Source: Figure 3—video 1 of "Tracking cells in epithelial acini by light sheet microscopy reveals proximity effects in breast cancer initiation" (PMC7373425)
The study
The authors grow primary mouse mammary epithelial cells in 3D Matrigel as acini (small balls of cells around a lumen), switch on the oncogenes MYC and Neu with doxycycline, either in all cells or only in single virus-infected cells, and follow the cells by inverted light-sheet microscopy.

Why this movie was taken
It shows the tissue-wide condition. The acinus comes from tri-transgenic (T) mice (TetO-MYC/TetO-Neu/MMTV-rtTA), so doxycycline (800 ng/ml) can induce the oncogenes in all cells. Magenta is H2B-mCherry, a nuclear marker in all cells. Green is H2B-GFP, a nuclear marker only in cells infected with a reporter virus; this virus carries no inducer, so green marks a subset of cells and does not mark which cells have the oncogenes. Single panel, 3D projection made in Imaris. Stacks were taken every 10 min with 1 µm z-spacing. Imaging began 24 h after doxycycline; the printed clock runs from 0 to 48 h, so it appears to count from the start of imaging. Scale bar 30 µm.

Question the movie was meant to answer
When the oncogenes are induced in the whole acinus, how do the marked and unmarked cells, and the acinus as a whole, behave over time?

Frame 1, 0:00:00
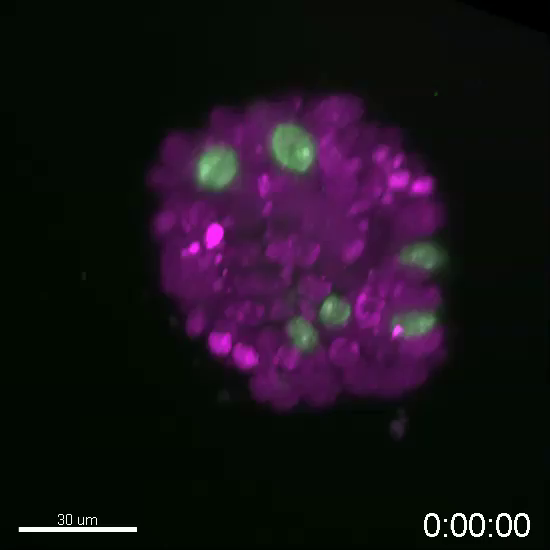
This acinus is a ball of mammary epithelial cells that normally forms a polarised layer, with basal surfaces on the Matrigel, apical surfaces facing a lumen, and neighbours held together by E-cadherin junctions. In mature acini, division is usually infrequent and contact with neighbours and matrix helps keep cells in place. Doxycycline lets rtTA drive MYC, which promotes growth and division but can also sensitise cells to death, and Neu, a receptor tyrosine kinase that activates the Ras–MAPK and PI3K pathways. Because every cell can respond, the experiment asks how cells behave when their neighbours carry the same oncogenes; the H2B-GFP cells are traceable samples, not a separate mutant class.

After about 24 h of induction, the acinus is still one cohesive body, roughly 75–80 µm across, with a lobed edge formed by its outer cells. Six clear H2B-GFP nuclei sit within it, some alone and some near each other, mostly smooth, oval and interphase-like. Several unlabelled cells have compact, very bright H2B-mCherry, some with small fragments beside them, suggesting condensed chromatin from dying cells, although mitosis or uneven expression could explain some. The centre is dimmer, but a projection of nuclei cannot show whether the lumen is open or filled.

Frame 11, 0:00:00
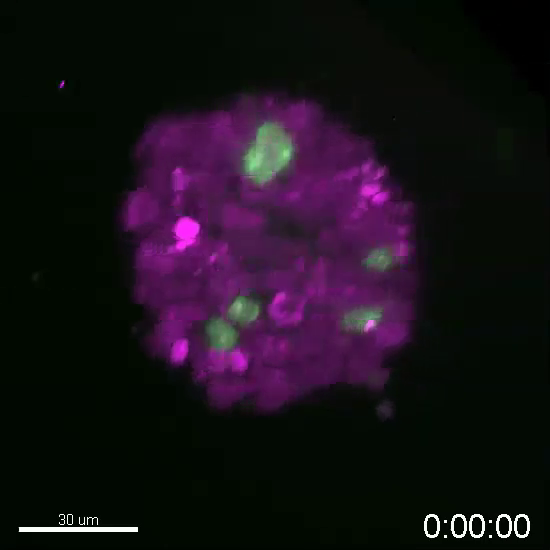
No biological time has passed: the clock still reads 0:00:00 and the acinus is being turned in view, so the shifting nuclei are not migrating and the upper two H2B-GFP cells are not fusing or touching. Those two now overlap only along the line of sight. The upper one that started nearer the edge drifts opposite to the lower pair, which places them on opposite sides of the acinus, so the infected cells are scattered around it, as expected if the virus hit cells independently. The lower two stay close as the view turns, so they are probably true neighbours, perhaps sisters.

The acinus remains about 75 µm wide from this angle, fitting a roughly spherical, cohesive epithelium. Its centre still looks dim, which modestly favours a nucleus-poor interior such as a lumen. One unlabelled cell keeps a ring-like H2B-mCherry pattern, possibly a prometaphase chromosome ring or chromatin gathered at the nuclear edge in early death; a static moment cannot distinguish them.

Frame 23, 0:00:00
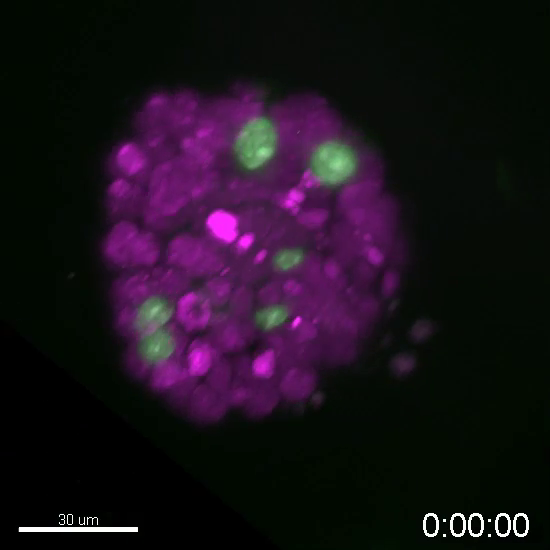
The acinus is still at its starting state, because the clock has not advanced and only the viewpoint has turned; none of the nuclear displacement is migration. The upper two H2B-GFP nuclei now separate cleanly, confirming two intact interphase cells, while the lower pair stays side by side, strengthening the case that they are true neighbours.

The unlabelled cell with ring-like H2B-mCherry still looks round and hollow after this turn. A flat prometaphase ring should narrow as it tilts, so this favours a shell of chromatin at the nuclear edge, perhaps early in death, though the turn is too modest to exclude mitosis. The brightest nucleus now resolves into a large mass with smaller separate bodies beside it, supporting apoptotic fragmentation. Some death may therefore already accompany oncogene induction, although untreated acini also lose cells.

The dark central gap becomes covered at this angle, making it weaker evidence for a lumen. A few faint nuclei lie outside the acinus; their origin is unknown.

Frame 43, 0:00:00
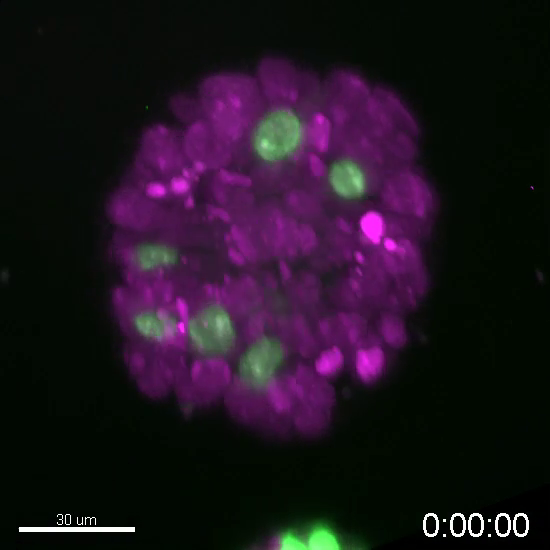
The acinus is still at its starting state: the clock has not advanced, so this larger turn of the view shows its three-dimensional layout, not migration. All six H2B-GFP nuclei remain smooth and interphase-like. The lower pair now stands about 15 µm apart, centre to centre, with a gap between the nuclei. Cells of this size can still touch at that spacing, so they may be neighbours, but nuclei alone cannot show it or make them sisters.

The brightest condensed nucleus keeps its small satellites as the view turns, so they really lie beside it, which fits apoptotic fragmentation. A second cluster of bright fragments sweeps the opposite way, placing it at a different depth, so chromatin breakdown probably affects at least two separate sites. The ring-like nucleus is no longer identifiable, leaving mitosis or death unresolved.

The acinus looks roughly 87 by 99 µm from here, suggesting an uneven spheroid, not growth. Strong H2B-GFP cells outside it probably belong to a neighbouring structure.

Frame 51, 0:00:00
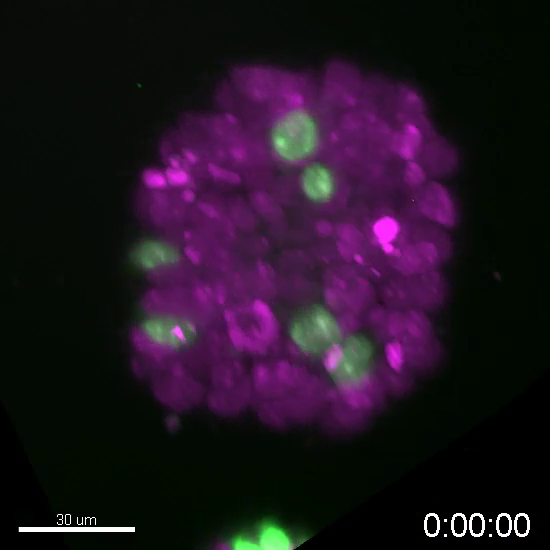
The acinus is still at its starting state: the clock reads 0:00:00 and only the view turns. The compact unlabelled nucleus crossing the lower-right H2B-GFP nucleus is overlap along the line of sight, not engulfment. Its bright partner now lies about 16 µm from it, rather than 11 µm, so they sit at different depths. That spacing is too wide for an early anaphase pair; separated daughters or two pyknotic cells remain possible.

A ring-like H2B-mCherry nucleus, perhaps the earlier one, emerges from beside the lower H2B-GFP cells, which probably hid it. Its roughly 13 µm width matches the larger interphase nuclei, fitting chromatin lining a nuclear edge, but a prometaphase ring viewed face-on remains possible.

The lower H2B-GFP nuclei nearly touch here, which fits adjacent cells, though it cannot show they are sisters.

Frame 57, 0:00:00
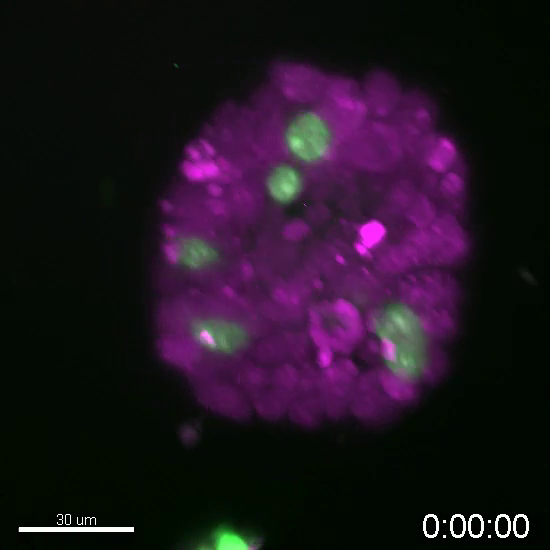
The acinus is still at its starting state: the clock has not advanced, and the view is only turning. The lower two H2B-GFP nuclei now share one elongated outline because they overlap in projection, not because they have fused. All six infected cells keep intact, interphase-like nuclei.

The two compact unlabelled nuclei stay about 17 µm apart and shift opposite to the lower H2B-GFP pair. The overlap passes from one compact nucleus to the other, confirming that they lie at a different depth and are not inside a neighbour. The bright body over the lower-left H2B-GFP nucleus also crosses from one side to the other, so it is probably condensed chromatin in another cell or debris, not part of that nucleus.

The ring-like nucleus remains open and about 13 µm wide. This fits a chromatin shell, but a turn of this size would narrow a flat ring too little to exclude prometaphase.

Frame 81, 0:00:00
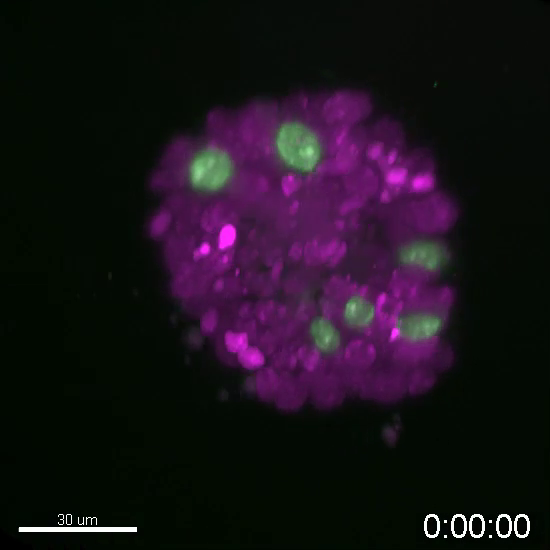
The acinus is still at its starting state: the clock has not advanced, so this large turn reveals architecture rather than migration or growth. All six H2B-GFP cells keep discrete, interphase-like nuclei. The lower pair separates again to about 11 µm between centres, confirming two nuclei; their closeness from several angles fits neighbouring cells without proving sisterhood.

The two compact unlabelled nuclei close from about 17 µm to 5 µm and cross in projection, so their apparent contact is neither fusion nor mitotic pairing. The second bright cluster resolves into several bodies, fitting chromatin fragmentation or a small group of condensed nuclei. The bright body on the lower-left H2B-GFP nucleus now sits beside it, supporting its being separate.

The ring-like nucleus narrows toward the acinus edge before becoming hard to follow. This weakens my spherical chromatin-shell reading and makes a flat prometaphase ring more plausible, although partial overlap or a flattened nucleus could also explain it.

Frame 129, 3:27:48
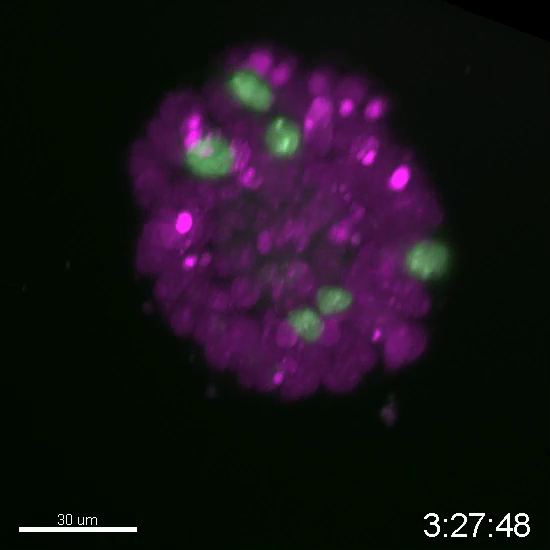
The clock now runs, and both infected and unlabelled cells complete mitosis, so the epithelium is cycling from the start. The large upper H2B-GFP nucleus becomes a plate-like bar at 1:52 and two compact daughters by 2:04. The daughters stay roughly 15 µm apart and lose their initial brightness, fitting chromatin decondensation within a cohesive epithelium. In an unlabelled cell on the upper side, H2B-mCherry chromatin is clumped at 1:04–1:16 and two bodies replace it by 1:28, about 13 µm apart. MYC/Neu may promote these divisions, but a few events cannot show a raised rate.

The ring-like unlabelled nucleus gives way to a compact bright body by 0:16, which is gone by 0:28. That speed favours a prometaphase ring closing into a plate over slow death. The two compact unlabelled nuclei dim by 0:16 and blend with their neighbours by 0:28, which favours decondensing daughters over pyknosis. The brightest condensed nucleus instead persists with separating fragments for over three hours, strengthening the apoptosis reading.

Two H2B-GFP cells at one flank converge until only one outline is resolved; one has probably moved behind the other, so six visible nuclei do not imply a loss. Neighbouring nuclei shift in different directions, suggesting local movement, perhaps with some whole-acinus rotation.

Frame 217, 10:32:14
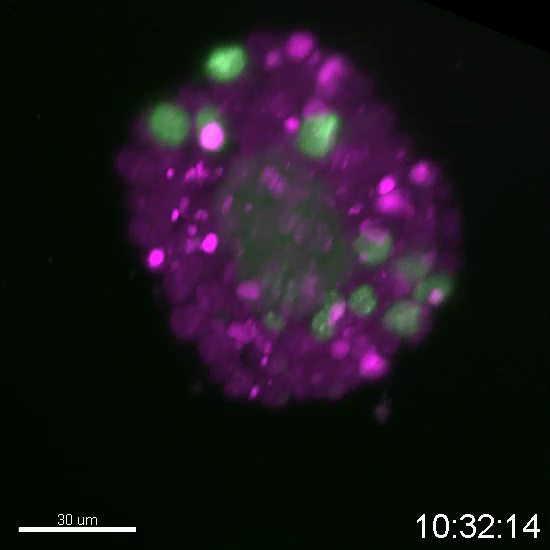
The acinus is now proliferating visibly: five infected cells divide, so all six starting H2B-GFP cells have divided once by 8:27. A cell in the upper flank condenses at 3:52 and forms two bright daughters by 4:10. The lower pair condenses together at 7:21 and gives four nuclei by 7:27–7:39. One cell of the opposite-flank pair divides in the same window; the other forms an edge-on plate at 8:15 and two nuclei by 8:27. Such near-synchrony may reflect shared ancestry or a shared response to induction. Nearby unlabelled cells divide too, two of them passing from clumped chromatin to separated pairs between 4:10 and 4:28. MYC/Neu probably drives this cycling, though there is no uninduced control here. The daughters stay near their origin and the acinus remains cohesive, widening from about 83 to 88 µm, which fits modest growth.

The opposite-flank pair reappears as two around 5:27, before dividing, confirming earlier overlap rather than loss. Beside the upper-flank daughters, a condensed H2B-mCherry-bright nucleus persists for over four hours, favouring death over mitosis. Other fragments also persist, so death accompanies division.

A diffuse GFP-channel haze fills a bounded central region, favouring a lumen; it may be autofluorescent secretion, released GFP or scattered light.

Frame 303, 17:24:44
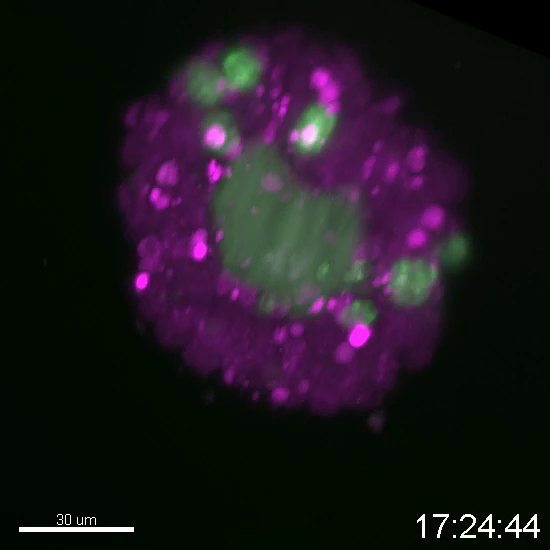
The epithelium now surrounds a clear, nucleus-poor central compartment, strengthening the lumen reading. The GFP-channel haze brightens most from about 14:01, gains a sharper border and fills roughly 38 by 43 µm. An indentation forms where the wall bulges inward. The lumen is probably collecting autofluorescent secretion or GFP from dying infected cells; thinning of the nuclei overlying it in this view could add to the effect.

The acinus stays cohesive and enlarges only slightly, to about 92 µm wide. Its three upper-flank H2B-GFP cells rearrange but remain three, with no division evident in nearly seven hours. In the lower family, one cell moves to the outer edge and bulges there, still in contact; others dim or overlap near the lumen, so their number is uncertain.

The condensed nucleus beside the upper-flank cells persists throughout, favouring death over mitosis. Another bright body now overlaps the upper inner H2B-GFP nucleus; projection cannot distinguish overlap from engulfment.

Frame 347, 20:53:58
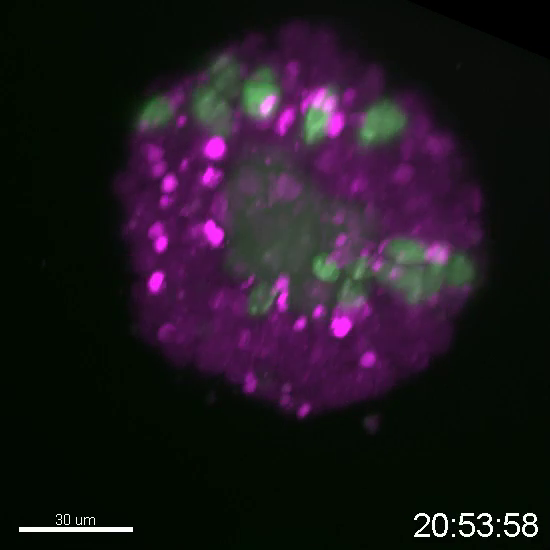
Infected cells in two parts of the epithelium divide almost together, so the acinus is still proliferating. The upper inner H2B-GFP nucleus is single at 19:06 but is replaced by two by 19:48, which end about 17 µm apart. In the upper flank, one nucleus narrows to a bar at 19:06, resembling a metaphase plate, then gives two by 19:48, ending the quiet spell there. MYC/Neu probably drives this cycling, and the daughters spread apart yet stay in the wall. The acinus reaches about 96 µm wide, and the outer-edge cell now lies within a smoother contour.

The lumen's GFP-channel signal falls sharply after about 19:06, while nearby H2B-GFP nuclei stay bright, arguing against general signal loss. Its contents may have leaked or been cleared, though nuclei reappearing over it suggest that cell movement or a changed optical path contributes. This does not show lumen filling.

The bright body slid off the upper inner nucleus before division, favouring overlap over engulfment. Condensed nuclei beside the lumen persist, so death continues alongside division.

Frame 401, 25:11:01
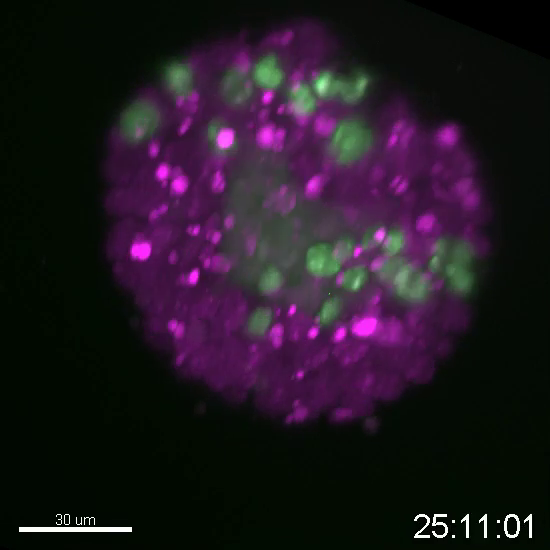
The acinus is in its busiest stretch of division so far, with five infected cells dividing at separate sites. An upper H2B-GFP nucleus becomes clumped at 21:42, forms a bar at 22:00 and gives two by 22:12. An outer-edge cell on the opposite flank condenses at 22:48 and is two by 23:00. A cell at the lumen border condenses at 23:05 and separates by 23:23. A dimmer upper-flank nucleus gives two parallel bodies at 23:47, and a cell below the lumen clumps at 24:35 and splits by 24:41. Two bright rods near the opposite flank at 24:53 are probably a sixth, though a strand from one makes breakdown possible. The upper-side dividers descend from cells that divided at about 2:04 and 4:10, so their cycle takes roughly 20 h.

One daughter overlaps the long-lived condensed nucleus, so that nucleus's apparent GFP is probably overlap. At 25:11 a large upper nucleus, long overlain by condensed H2B-mCherry, gives way to an irregular dumb-bell at the outer edge. Nuclear breakdown fits better than division, because no paired plates precede it.

Most daughters stay in the wall as the acinus widens to about 102 µm, consistent with MYC/Neu-driven, tissue-wide growth. Condensed fragments persist, so death continues.

The lumen haze recovers by 21:41–22:17, then fades as nuclei reappear over it, weakening my leakage or clearance idea and favouring changes in overlying cells.

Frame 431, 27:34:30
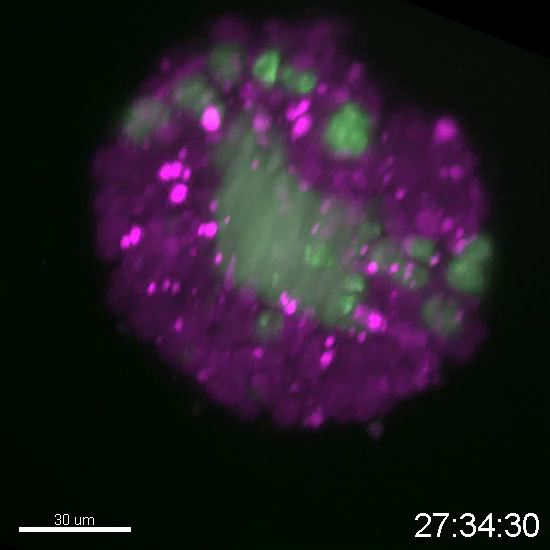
The lumen comes back into clear view as one elongated compartment, so the wall still surrounds an open central space despite earlier divisions. Its GFP-channel haze brightens steadily after 25:29, to about 60 µm long by 27:34, while the H2B-mCherry nuclei over it thin out. Nearby H2B-GFP nuclei do not brighten together, arguing against a general gain change. Signal in the lumen rises in the mCherry channel too, so released H2B-GFP alone cannot explain it; autofluorescent secretion, or both histone markers from dying cells, fits better. Overlying cells probably also shift aside.

An infected cell probably dies at the outer edge. The irregular bright dumb-bell of the upper side contracts from 25:11, slides along the margin as a small ragged body and is gone by about 26:10, as shed nuclear debris would be; daughters would instead have rounded up and stayed.

Infected cells bordering the lumen become smaller, lobed or dimmer, and one is lost in the haze. They may be dying or moving deeper; masking by the haze is also possible. An upper-flank cell shows a bar-like chromatin body near 26:28–26:46, possibly metaphase, but no daughters resolve clearly.

The large upper H2B-GFP nucleus remains single. The acinus stays cohesive at about 106 µm wide, and condensed nuclei persist.

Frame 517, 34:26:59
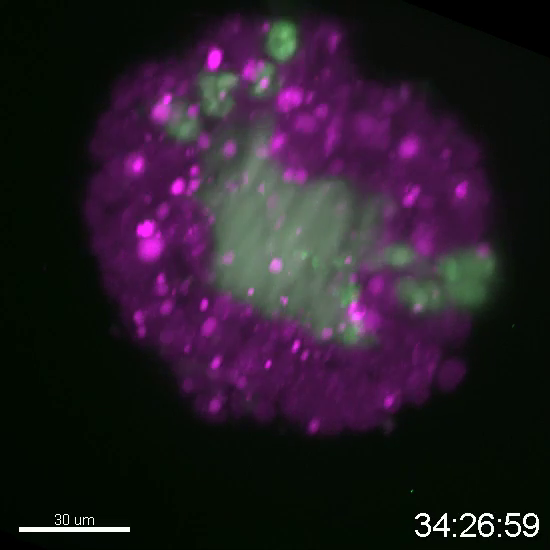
The balance among the infected cells now tips from division toward nuclear breakdown. One division is clear early: a lumen-border cell brightens and clumps at 28:04–28:10 and is two by 28:22. After that, deaths dominate. Below the lumen, a smooth H2B-GFP nucleus collapses into a bright sliver and specks between 29:10 and 29:40, and these are gone by about 31:00. On the upper side, the large H2B-GFP nucleus turns mottled at 33:09. By 33:21 it is a dim remnant and a compact body bright in both markers; the body slides along the outer edge and vanishes by 34:27. Chromatin condensation, fragmentation and shedding toward the matrix fit best, because no second intact nucleus appears. MYC's ability to sensitise cells to death may be showing.

In the upper flank, nuclei look lobed and studded with H2B-mCherry-bright spots, which fragmentation or overlapping debris would both produce. One bright, intact nucleus moves to the outer edge. A rounded H2B-mCherry-bright mass in the wall opposite the outer-edge cells persists from about 29:58, too long for typical mitosis.

The lumen stays open, changing from elongated to blockier with a narrow extension toward the flank, probably as its wall rearranges. The acinus remains cohesive at about 110 µm wide, with outer cells bulging but still attached.

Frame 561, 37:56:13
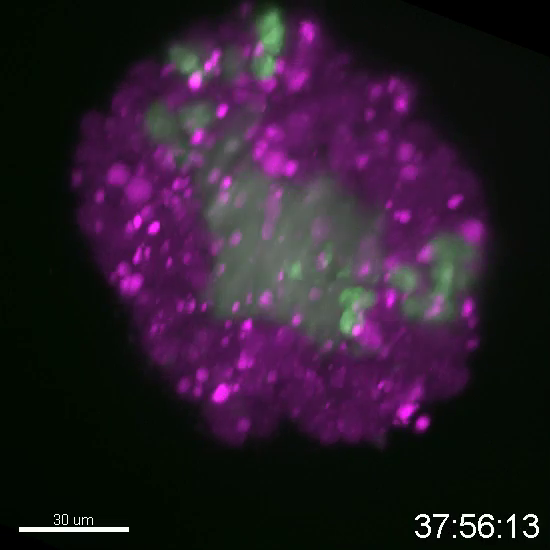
The wall keeps losing cells while the acinus holds together, now about 113 µm wide. The rounded H2B-mCherry mass opposite the outer-edge cells gives way after about 35:44 to smaller, separating bodies, strengthening apoptosis, and small bright fragments become more numerous along the lower wall. MYC-sensitised death is plausible, but there is no uninduced control here.

In the upper flank, an infected nucleus that looked lobed and studded is resolved by 36:38 as two smooth, dim, rounded H2B-GFP nuclei, so overlapping debris had probably made it look broken. They could be daughters or two cells separating in view. The bright nucleus at the outer edge becomes an elongated, two-lobed signal, probably overlapping a neighbour, though division is possible. The opposite outer-edge group changes from a compact block to a curved, dimmer cluster, suggesting rearrangement or breakdown.

The lumen persists; its haze dims from soon after 36:00 while lobed H2B-GFP bodies near its border stay bright, again arguing against general signal loss.

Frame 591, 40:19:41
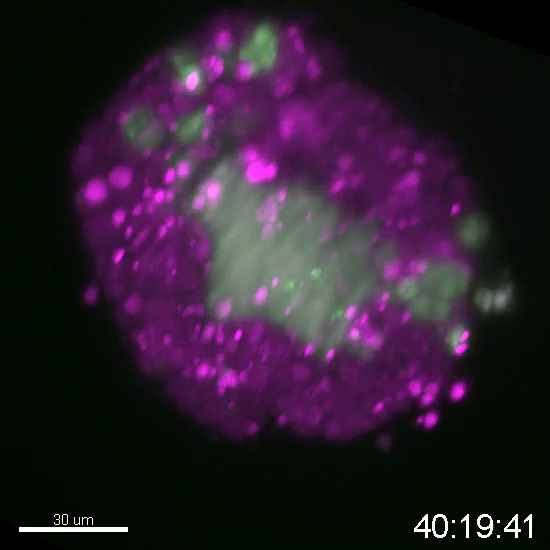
At least one infected cell breaks down, and its nuclear material leaves the epithelium on the basal, matrix-facing side. In the outer-edge group, a bright, irregular H2B-GFP body appears at 38:08–38:14 with a protrusion through the edge. By 38:26 pieces lie beyond the wall, and from 38:56 a pair of compact bodies bright in both markers sits clear of it. Their size and splitting favour extrusion of a dying cell over escape of an intact one. From about 40:00, a second diffuse H2B-GFP patch appears around split, condensed H2B-mCherry bodies at the same edge, perhaps another death. A smoother, rounder H2B-GFP nucleus bulges from the same flank; it may be viable, and nuclei alone cannot show whether it is still attached.

The lobed H2B-GFP bodies near the lumen shrink to small specks by 39:13–40:19, fitting fragmentation and clearance, although the haze sharpens and brightens and could mask some. Condensed nuclei appear over the lumen's upper-flank extension, so shedding inward is possible, but overlap is too.

The two smooth upper-flank nuclei persist. The two-lobed bright edge nucleus resolves into one compact outline, weakening the division reading. The acinus stays cohesive but barely enlarges, at about 114 µm in mean diameter, so losses may now offset division.

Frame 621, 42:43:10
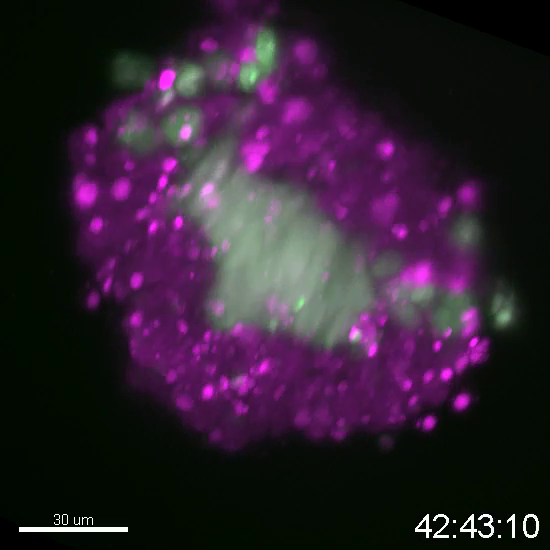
The acinus is rearranging rather than clearly dividing, as its outer edge grows more lobed and debris persists in the wall. A dim, rounded H2B-GFP nucleus emerges beyond the upper-flank edge between about 41:55 and 42:25, probably carried out from behind the wall, since no mitosis is resolved beside it. The smooth nucleus that bulged from the opposite flank now lies against unlabelled nuclei within the contour, favouring an attached cell over one escaping. The small bodies shed nearby stay outside, supporting extrusion of dying material.

One smooth upper-flank nucleus carries a condensed H2B-mCherry body over it from 41:25 onward. Persistence for over an hour is compatible with a neighbour engulfing an apoptotic fragment, but overlap is equally possible.

The lumen stays open with a smoother border, and its H2B-GFP specks dwindle, fitting clearance or masking. The acinus is about 115 µm wide, mainly through outward-bulging edge cells, so this need not mean net cell gain.

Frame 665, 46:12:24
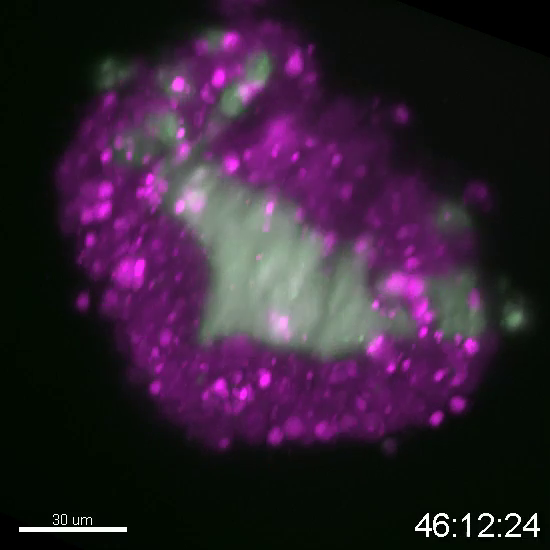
The lumen is being reshaped as its wall cells rearrange, while dying material persists at both surfaces of the epithelium. From about 44:00, a narrow strand of haze reaches toward the upper-flank H2B-GFP cells. On the opposite flank, several H2B-GFP nuclei give way by 44:54 to a smooth, diffuse block, and the lumen tapers toward it. Clefts or a side pocket opening between cells would fit, but blurred, overlapping infected cells could look similar.

Condensed H2B-mCherry bodies stay over the lumen at its upper-flank end and lower border, making inward shedding more plausible without excluding overlap. The body on the smooth upper-flank nucleus remains until about 44:54, then lies at its edge, weakening engulfment; both dim nuclei there become irregular, possibly breaking down. The outlying H2B-GFP nucleus also becomes ragged, and the opposite shed body stays outside.

No infected cell clearly divides. The acinus remains cohesive, roughly 120 µm wide, so lumen and wall remodelling may contribute to its enlargement alongside any cell gain.

